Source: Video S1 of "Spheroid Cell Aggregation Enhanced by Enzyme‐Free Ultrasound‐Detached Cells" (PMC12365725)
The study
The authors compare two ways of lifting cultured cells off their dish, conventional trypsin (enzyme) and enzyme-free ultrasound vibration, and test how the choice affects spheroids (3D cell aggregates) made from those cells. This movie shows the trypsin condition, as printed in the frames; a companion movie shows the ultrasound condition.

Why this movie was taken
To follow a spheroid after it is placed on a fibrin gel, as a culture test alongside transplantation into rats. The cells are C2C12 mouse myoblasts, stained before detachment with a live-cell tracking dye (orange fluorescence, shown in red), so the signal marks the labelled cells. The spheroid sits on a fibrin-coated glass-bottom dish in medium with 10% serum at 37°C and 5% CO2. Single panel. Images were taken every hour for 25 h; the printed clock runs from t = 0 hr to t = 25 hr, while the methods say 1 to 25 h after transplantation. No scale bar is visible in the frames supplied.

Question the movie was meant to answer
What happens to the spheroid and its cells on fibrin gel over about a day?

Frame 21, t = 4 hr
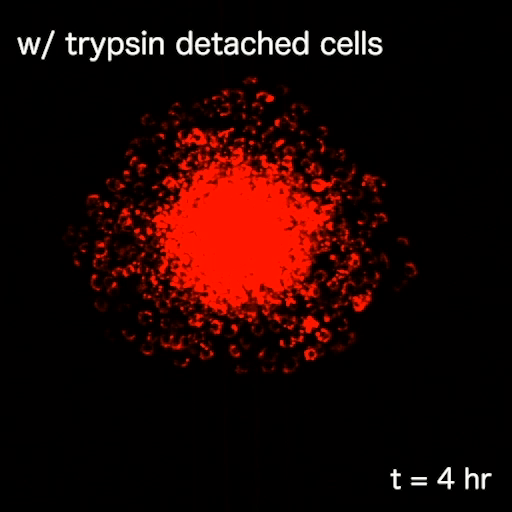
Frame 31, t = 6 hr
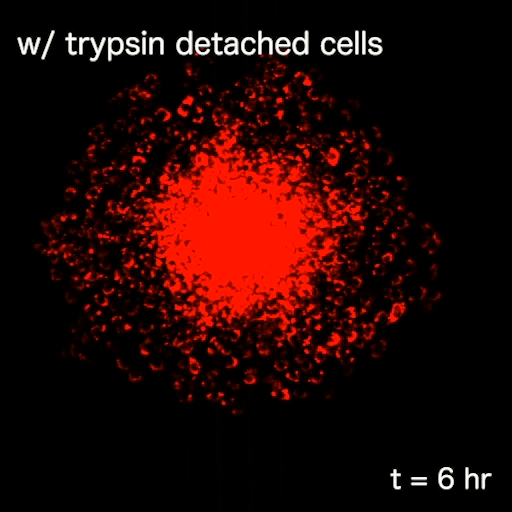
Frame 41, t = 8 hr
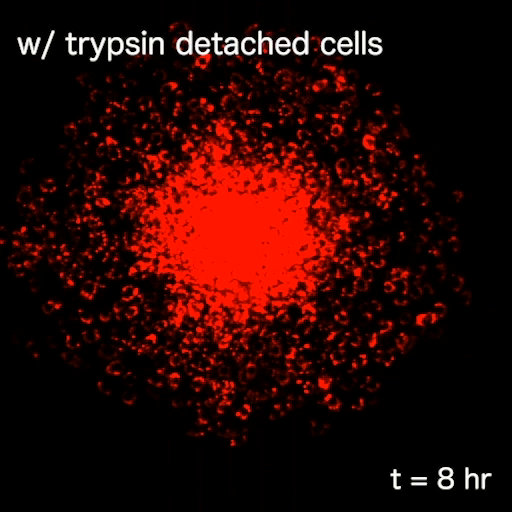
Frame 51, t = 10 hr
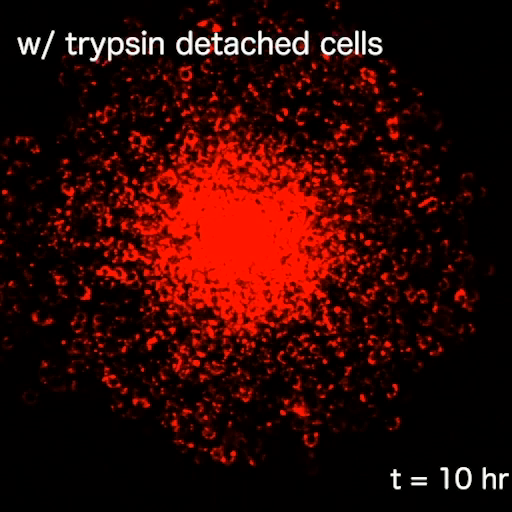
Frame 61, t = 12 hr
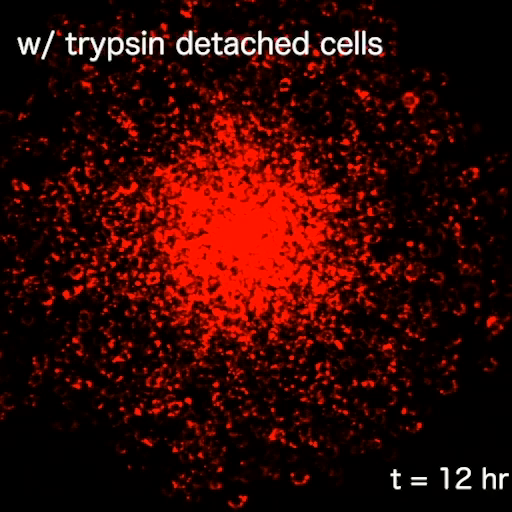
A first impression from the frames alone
One round-looking myoblast can probably be followed for about 13 h on an almost purely radial path. Seen: a probable match for the bright rim cell of the notes already sits near the core edge at 4 h. It can be followed hourly for most of the time to 17 h. Its bearing from the core centre stays within roughly ten degrees, while its distance from the centre rises more than threefold. It stays a ring, with only brief tails, and no daughters are seen. Established: isolated myoblasts usually wander and elongate, and directional memory commonly fades well before half a day. Inference: something keeps renewing the outward bias long after neighbours thin out, such as radially aligned fibrin strained by the spheroid, a self-generated gradient of serum factor or fibrin products, or repulsion from cells behind. Identity at 10–11 h is less certain than at other times.

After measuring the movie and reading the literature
One straight-moving cell follows a colony-wide outward flow
One bright muscle-precursor cell travels almost straight outward from the cell ball for about 12 hours, but the cells around the whole ball move outward at similar speed, so most of its straightness is what the spreading of the colony predicts and no special compass in that cell is needed.

When a ball of C2C12 myoblasts settles on fibrin it flattens and feeds a widening disc of cells. The first reader picked one bright ring on the upper-right flank and proposed that something renews its outward bias for half a day.

What is missing comes first. There are no isolated cells on the same gel, no fibre images and no gradient readout, so the cause of outward motion is untested. The long path rests on one cell, chosen because it could be followed. Pattern correlation across the population is lost after 2-3 h.

The path itself is real. In 13 hourly images from 4 to 16 h the ring moves from 96 to 319 px from the core, between 31 and 39 degrees, with straightness 0.95. A linker using brightness but no direction recovers the chain forwards and backwards for all three step limits of 40 px or more; shorter limits lose it at one 34 px step. The ring breaks into two arcs at 9-10 h. 'Round' describes the dye; phase contrast at day 1 shows elongated cells in a continuous sheet.

The interpretation compared this cell with isolated wanderers, which is the wrong baseline. Hour to hour, cells 90-170 px from the core move outward by 6-26 px with almost no turning in 24 of 24 sector-periods in this movie and 24 of 24 in the ultrasound movie, against 3 of 24 in each mismatched-angle control. The cell moves 18.5 px/h. The front advances alike in three sectors. Constant drift plus memoryless sidesteps of the observed size gives the same straightness and bearing range, though with parameters taken from this movie.

The match is not perfect. Masked surroundings agree with the cell's step in 9 of 12 hours, not in 3. Flow from other sectors predicts 252 px at 12 h, against 219 seen, and then breaks down; flow from the other movie predicts 296 at 16 h, against 319. The cell lags midway and is faster than that flow in its last two hours. These are differences in speed, not in heading.

Speed falls first near the core while the outer zone keeps moving, as expected of crawling into free space fed by a shrinking aggregate; that is inference.

The paper says cells migrate outward in concentric patterns and shows day-1 colonies; I found no tracking. Radial outflow from unconfined spreading aggregates is published. What is left is one ordinary example in myoblasts on fibrin, of low interest.

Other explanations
(1) Wrong linking, about 0.05: two arcs at 9-10 h and a 34 px step at 14-15 h speak for it; forward and backward linking (3 of 3 gates of at least 40 px) and a blob score at least twice any neighbour at 13-16 h speak against it. (2) Cell-specific memory or guidance beyond the flow, about 0.06. For: tangential autocorrelation 0.34 (11 pairs) and outrunning the other-movie flow at 14-16 h. Against: that excess is speed rather than straightness, and memoryless noise suffices for bearing. (3) Radially aligned or strained fibrin as driver of the flow: untested; Figure S1b shows radially aligned cells near the core, not fibres. (4) Self-generated serum or fibrin-product gradient: untested. (5) Contact repulsion or crowding from behind: untested; compatible with speed falling to 0-2 px/h at 80 px after 16 h while zones at 160-230 px keep 12-18 px/h in the trypsin movie. (6) Stage drift: rejected, since motion is outward at all 8 angles. (7) Saturation, bleaching or dye dilution: cannot move a centroid outward at every angle, but they favour picking one bright cell (selection effect).

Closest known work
Nearest: PMC11285874 (opened by keyword): unconfined spreading aggregates expand a monolayer with outward PIV motion, near-uniform monolayer velocity and a radially outward flow. Same: aggregate-fed radial outflow. Left as new: only the C2C12-on-fibrin setting and one 12 h cell path within it. Others opened by keyword: PMC7174381 (model, constant colony-boundary speed under contact inhibition); PMC7783155 (tracked U87 nuclei leaving spheroids on 2D Geltrex, explained by mechanics, random motion and attractant, some cells returning); PMC4058079 (Eph repulsion in PC-3 dispersal); PMC10777344 (C2C12 spheroid edge cells migrate in alginate, no tracks); PMC5536867 (neural crest cluster dispersion). Abstract only: PMC8887745 (radial collagen fibres bias invasion).

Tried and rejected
First polar measurement used a wrong vertical centre for the trypsin movie; redone. A multi-lag script returned nothing; replaced. Population heading memory: pattern correlation at lags of 3-6 h is not clearly above mismatched angles in either movie, so half-day persistence of the population is NOT shown. Automated tracks of other bright cells: several of the top-ranked ones are poor (straightness 0.15-0.5, some not moving outward) and were not used as individual evidence; nearest-brightness linking gave only 72% and 66% outward steps against 42% and 41% in rotated controls. Local PIV disagreed with the cell in 3 of 12 hours. Held-out flow prediction failed after 12 h in the trypsin movie. Linker gates of 26-36 px lost the cell at 14-15 h. Ultrasound front in the 25-50 deg sector was contaminated by the label and discarded.

